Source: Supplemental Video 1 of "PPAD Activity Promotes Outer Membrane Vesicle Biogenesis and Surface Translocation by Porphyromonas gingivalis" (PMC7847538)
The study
The authors compare the fimbriated strain 381 of this oral anaerobe, long described as nonmotile, with a mutant lacking the secreted enzyme PPAD (peptidylarginine deiminase). They ask how the bacterium changes between surface-attached growth and surface migration.

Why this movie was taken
It is the parent-strain (381) recording, for comparison with the mutant; the text cites it for roughly 48 to 96 h of incubation. A coverslip with a tiny dot of cells was inverted onto a chamber of soft agar medium (Todd-Hewitt broth, 0.3% agar) and filmed at the agar-coverslip interface inside an anaerobic chamber. Single panel, phase contrast, 100x objective, no fluorescent marker; grey levels show only optical contrast. The clock at top right runs from 0 to about 59.7 s. The stated recording interval is 15 ms, but this file has only 373 frames, many of them repeats. No scale bar is visible in the supplied frames.

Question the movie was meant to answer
How are the parent-strain cells arranged at this interface, and what, if anything, changes in their position or arrangement over one minute?

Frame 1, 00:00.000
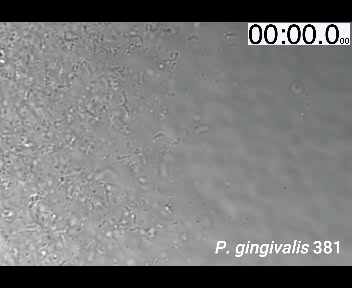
The system is the edge of a *Porphyromonas gingivalis* population held between glass and soft agar, with cells crowded on one side and thinning into nearly empty medium. This Gram-negative anaerobe has no flagella. From other work, it adheres to surfaces and partner cells through FimA and Mfa1 fimbriae, and uses a type IX secretion system to export gingipain proteases, which feed it peptides, and PPAD, which converts arginines, especially C-terminal ones left by gingipain cleavage, to citrulline. PPAD could therefore alter surface proteins that set how tightly cells hold on, and the mutant comparison tests this; here the parent has PPAD intact.

The parent population is in a loose, patchy arrangement: short rods and coccoid cells lie singly, in small clusters and in short chain-like files with no common orientation. Blurred bright or ringed bodies among them are probably cells above or below the focal plane, so the layer is likely not a strict monolayer. Ahead of the margin lie only a few isolated cells or small groups, which could have been left by inoculation, growth, fluid drift or migration. One frame cannot separate these. Over the next minute, attached cells should hold their places, loose ones jiggle, drifting ones shift together, and actively migrating ones move relative to neighbours.

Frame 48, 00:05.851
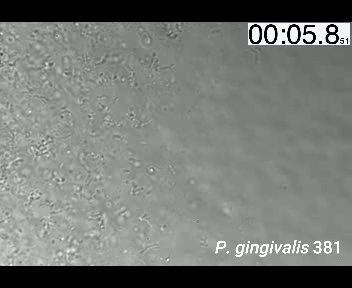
Most of the parent-strain cells appear only weakly held: within under six seconds the rods and short files have changed place, orientation and neighbours, and the few cells ahead of the margin have been replaced by others. A few small clusters among the crowded cells stay near the same sites while their outlines are reshaped, so those cells may be anchored to the glass or to each other, probably by fimbriae, with looser members pivoting around them. Because these sites hold, the glass itself is not drifting, although the loose cells could still be carried past it.

The margin does not advance in these seconds. No rod can be matched from one distinct view to the next, so the cells' headings cannot be read. Views a fifth of a second apart on the clock differ as much as views two seconds apart; if that clock is right, the reshuffling is far too fast for growth. Brownian jostling, local fluid motion and cells moving through focus in a thin wet film are likelier, though active movement remains possible. Images are repeated for about two seconds between updates, so the stillness is not a pause and I would not calculate speeds.

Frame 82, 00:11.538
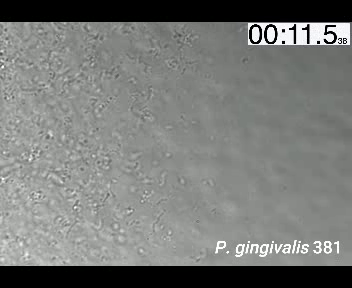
The parent population now divides more clearly into a few held sites and a mobile majority. Two compact clusters among the crowded cells, and one at the margin, stay near their sites while their members are rearranged in every new view. This strengthens the case for anchoring, though fimbrial attachment is still a guess and individual members may be exchanging. Ahead of the margin, a pair of rods gives way to a compact dark spot close by, perhaps a tethered cell tipping on end or one cell leaving, so some outlying cells may be held too.

Between these sites, longer files appear near 9.7 s and are gone by 11.5 s, so they are probably chance alignments or weakly linked cells rather than durable chains. The margin also begins to reach outward: it lies about one rod length beyond its place in the first six seconds, and dark cell material in the sparse zone has risen by roughly two thirds. The held sites do not shift with it, so the loose cells are spreading over the glass. Stirring or local flow in a wet film could do this; the sparse distinct images cannot exclude active movement.

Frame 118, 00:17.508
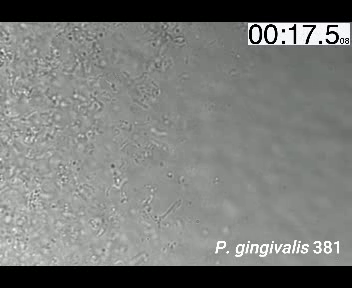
The parent population keeps its broad layout, with a crowded zone thinning to a sparse margin, while its members are rearranged so thoroughly that few rods can be followed. The lower of the two compact clusters stays near its site with a reshaped outline, which still suits local anchoring. The upper one reappears by 13.5 s about a cluster-width deeper along the edge. It may have slid or come apart while other cells gathered nearby, so its attachment is less certain than I suggested.

At the margin, short files give way by 17.5 s to an angled assembly with one long straight arm, about twice the length of a typical short rod here and so probably several cells end to end. Its sudden appearance suggests alignment or movement into focus rather than growth. The outlying spot I thought might be a tethered cell is gone by 13.5 s, so that idea loses support.

The margin keeps the rod length it has gained, and its sparsest cells reach slightly farther, so the outward spread has lasted through many rearrangements. With cells unmatched between views, nothing shows whether neighbours move together.

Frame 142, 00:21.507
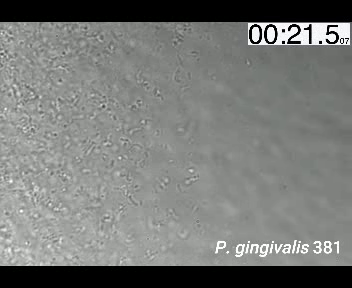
The parent cells' larger assemblies are coming apart within seconds, so the contacts between many of them are probably weak or just chance alignments. The long-armed assembly at the margin is reduced to a short, slender file by 19.5 s and has no recognisable counterpart by 21.5 s; separation, tilting or movement out of focus could each explain this. The rounded group farther up the margin likewise gives way to a loose diagonal line, then to small separate groups.

The lower compact cluster is harder to recognise, with only a looser band near its site, which weakens my case for lasting anchoring there. A group at the far upper margin persists but ends slightly outward, so it may be a cohesive clump that slides rather than a fixed one.

The sparse cells hold the ground gained earlier without clear further spread in these four seconds. Passive stirring of loosely associated cells still fits, without excluding active movement.

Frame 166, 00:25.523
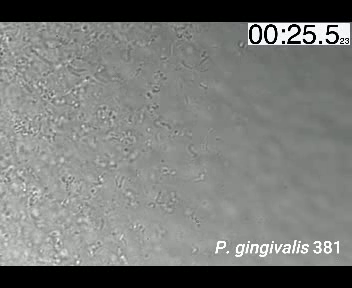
The parent-strain cells keep exchanging neighbours, but a few sites in the crowded zone hold better than my last note implied. Three small clusters there, one well inside the crowd and two lower down, can be recognised near the same sites in each distinct view through 25.5 s, though their outlines are remade each time. That fits local anchoring or cohesion, perhaps fimbrial, with loose members shifting or being replaced around a held core. The clump at the far upper margin also stays close to its site, having shifted slightly inward and then outward, so my suggestion that it was sliding outward weakens.

Elsewhere, parallel rods separate or leave focus, and scattered margin cells give way to a broken line of small groups. Well ahead, a dark spot is followed by a rod farther out, then a spot farther back. If this is one cell, it is tumbling without a steady heading.

The sparsest cells now reach about three rod lengths beyond their starting limit, with roughly twice the cell material in that zone, while the denser part of the margin has moved only about one. So loose cells are still spreading outward past held sites; flow, random spreading or active movement could drive it.

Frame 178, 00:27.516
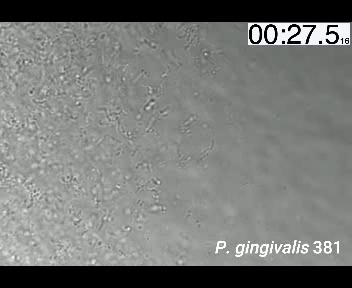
The parent-strain cells still combine a few persistent sites with a loosely held majority. The two lower clusters in the crowded zone remain in place through another wholesale rearrangement of their neighbours, although their outlines change again. A tiny group at the lower margin also stays almost where it was. Such repeated local retention is hard to explain by chance regrouping alone, so it strengthens the case for anchored cores, perhaps through fimbriae. The clump at the far upper margin also persists, now broader and slightly outward, and may have gained or spread out members.

Between these sites, the V-shaped pair of rods and the broad lower-margin group have no clear counterparts. Short files now form a broken arc farther up the margin, most simply a new chance arrangement of loose cells. The spot well ahead has gone, leaving its tumbling unresolved. The sparse zone keeps filling: cell material beyond the starting margin is now nearly three times its first level. The individual rearrangement comes in steps between repeated images, so its speed is unknown; outward flow or random spreading of loose cells remains simplest.

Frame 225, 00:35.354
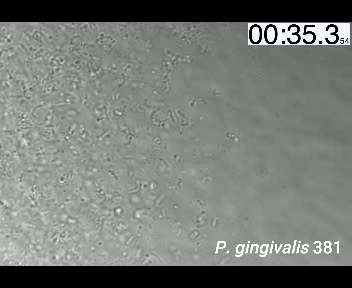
The parent population keeps its two states, a few held clusters in a loose crowd, while its margin moves farther out. Three clusters in the lower crowded zone stay within about a cluster-width of their sites at every distinct view through 35.4 s, while the cells between them are replaced. The middle one loses its flanking cells and leaves a compact dark body that has sat at this spot since the first view, so it looks like a fixed core around which cells come and go. It may be an attached cell seen end-on, but debris on the glass would look similar, and fimbriae are still a guess.

At the front, an upright file at 30.1 s is followed near the same height by a curved group, a file pointing outward, a wavy upright file, then a compact group slightly farther out. One flexible assembly turning and drifting could explain this, as could different cells. The spread is general: the denser margin lies about two and a half rod lengths beyond its start and carries about three times the cell material, in upper, middle and lower parts alike. Since the held sites do not move, this is not drift of the glass; local flow, random spreading or active movement remain possible.

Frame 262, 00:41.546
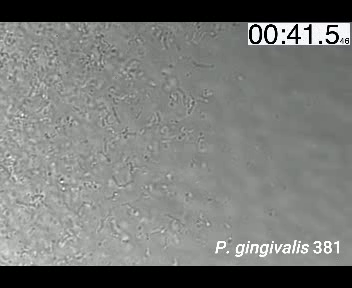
The parent population keeps its held sites while the loose cells around them turn over again, and the outward spread of the margin lasts. The three lower clusters in the crowded zone are recognisable near their old sites through 41.5 s. At the middle one, cells gather into a knot around the compact dark body and disperse again, while the body itself stays put. This favours a fixed core with loosely attached members, perhaps held by fimbriae.

At the front, the compact group gives way to a curved file nearby, and by 39.5 s the outermost clear groups have fallen back by about a rod length, leaving faint isolated spots ahead at 41.5 s. The margin behind them does not retreat: it lies about four rod lengths beyond its starting place. A slender file at the upper margin and a V-shaped file within the crowd appear without clear precursors, probably through realignment or movement into focus. The outermost cells thus move back and forth while the population as a whole has shifted outward, which local flow or random spreading could produce, and untracked cells could still move actively.

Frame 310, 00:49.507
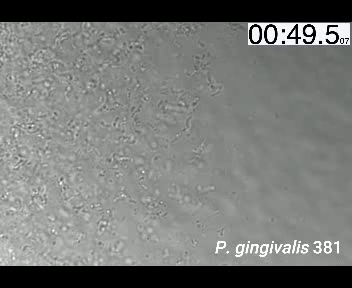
The parent-strain cells keep regrouping around the same three lower sites in the crowded zone, now recognisable through 49.5 s. The smallest, a compact dark body with a bright neighbour, hardly shifts, while the two looser clusters change outline in every distinct view and the surrounding rods are replaced. Retention through so many rearrangements makes anchored cores more convincing, although no attachment is seen and fimbriae remain a guess.

At the upper margin, the slender file is gone by 44.2 s and the V-shaped file within the crowd is lost too. A branched group appears by 45.5 s, then a long wavy line by 48.1 s, and finally a broken string of short files and clumps along the edge. Cells can therefore line up end to end and separate within seconds, suggesting weak or chance contacts.

The margin now halts about four rod lengths beyond its start, and its boundary has become steeper, with more cells gathered just behind it. Free diffusion alone should blur a boundary, so loose cells may be carried outward and held up at a limit, perhaps the edge of the wet film. Two faint specks well ahead keep their places and are probably stuck cells or debris.

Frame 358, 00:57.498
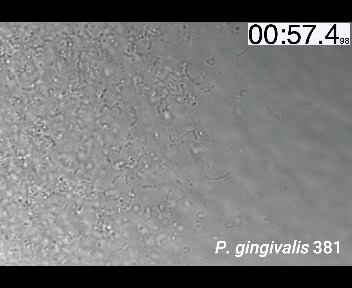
The parent-strain population nears the end of its minute with the same few held sites in a crowd that keeps reshuffling, but with its margin displaced outward. The compact dark body in the lower crowded zone holds almost exactly through 57.5 s, while its bright companion fades and neighbouring rods come and go. This is the best case for a cell or small clump attached to the glass, perhaps by fimbriae, although debris is not excluded. The two looser clusters beside it are recognisable only as changing groups, at one point a broad band, so I trust their anchoring less than my last note did.

At the margin, the broken string of files is gone by 52.1 s. A slender wavy file follows, then a crowded upper group with slanted and curved files. The margin itself stays about four rod lengths beyond its start, and the sparse zone holds nearly four times its first cell material, so the earlier advance has been kept rather than reversed. Outward transport or spreading of loosely attached cells that has now stalled fits best; single-cell active movement is unresolved. The two specks well ahead still hold, consistent with stuck cells or debris.

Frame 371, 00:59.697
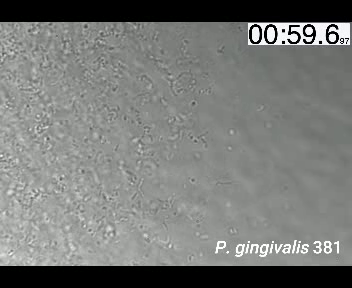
The parent population ends its minute still in two states, with a few retained sites inside a crowd that has rearranged once more. After repeated images, one step replaces most rods. The compact dark body is still at its place with small cells around it, and a cluster with bright bodies stays near its place below it. A few local anchors, perhaps fimbrial, remain plausible.

At the margin, the crowded upper group gives way to a loose ring of short cells, and the curved file farther down is replaced nearby by a thin straight one, which could be the same flexible file or different cells. Several bright, rounded bodies now lie ahead of the edge, probably cells out of the focal plane that moved in sideways or from another depth.

Over the whole minute, local arrangement turned over repeatedly while the margin moved outward by about four rod lengths, mostly between about 9 and 36 s, and then held. Individual headings could not be read. Stirring plus outward flow or spreading of loosely attached cells is a simple explanation, but active movement cannot be excluded. The two faint specks ahead still hold, consistent with stuck cells or debris.

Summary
*P. gingivalis* 381 has no flagella. From other work, it adheres through fimbriae, and PPAD may modify the surface proteins that set how firmly cells hold [PMC6367333]. Between glass and soft agar, the parent cells form a patchy crowd that thins into nearly empty medium (0 s). Rods, coccoid cells and short files rearrange within about 6 s and keep doing so to 59.7 s, without common alignment. A straight-armed assembly stands out at 17.5 s and is unrecognisable by 21.5 s. Small groups at two lower sites in the crowd recur near their places at 0, 17.5, 27.5, 41.5 and 59.7 s with changing outlines, and a dark body at one of them hardly moves, suggesting local anchors, perhaps fimbrial.

The margin moves outward by about four rod lengths, mainly between about 9 and 36 s, and then holds; cell material beyond the starting margin rises nearly fourfold. Held sites and specks do not move with it, so this is not drift of the glass. The boundary also steepens, and the crowd behind does not thin, which simple diffusion alone would not give. Outward flow in the wet film, supply of cells from behind or another depth, or active spreading could.

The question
The movie answers partly. The arrangement is clear: parent cells are loosely scattered as singles, small clusters and transient files, densest behind an irregular margin (0, 17.5, 41.5 s). Over the minute neighbours change almost completely, a few sites are retained, and the population margin spreads outward and stops (compare 0, 27.5, 41.5 and 59.7 s). The movie does not show whether cells propel themselves. It holds about fifty distinct views separated by repeats; no rod can be matched between them, so headings and speeds are unknown, and no scale is visible. It cannot show PPAD's role by itself.

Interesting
1. Retained sites amid turnover could mark adhesive cores that exchange members. I am confident of the dark body's fixed place, less so of attachment; it could include debris. Continuous imaging of sparsely labelled cells, in parent and fimbria-deficient strains, would test this.

2. Files, arcs and the ring at 59.7 s could reflect weak end-to-end contacts, or chance alignment in a thin film. Long files are seen more often in the later, more populated margin. Confidence in lasting contacts is low. Tracking whether neighbours move together, at several focal depths, and repeating with gingipain or fimbrial mutants would separate these.

3. The outward spread is well supported, its cause is not. In gliding Bacteroidota the type IX secretion motor also powers movement, but *P. gingivalis* is described as non-gliding and without gliding adhesins [PMC12635249], so a role here is a guess with low confidence. Beads and killed cells in the same chamber would reveal flow and diffusion; live cells moving farther, an effect lost with proton-motive-force inhibitors, would favour active movement.

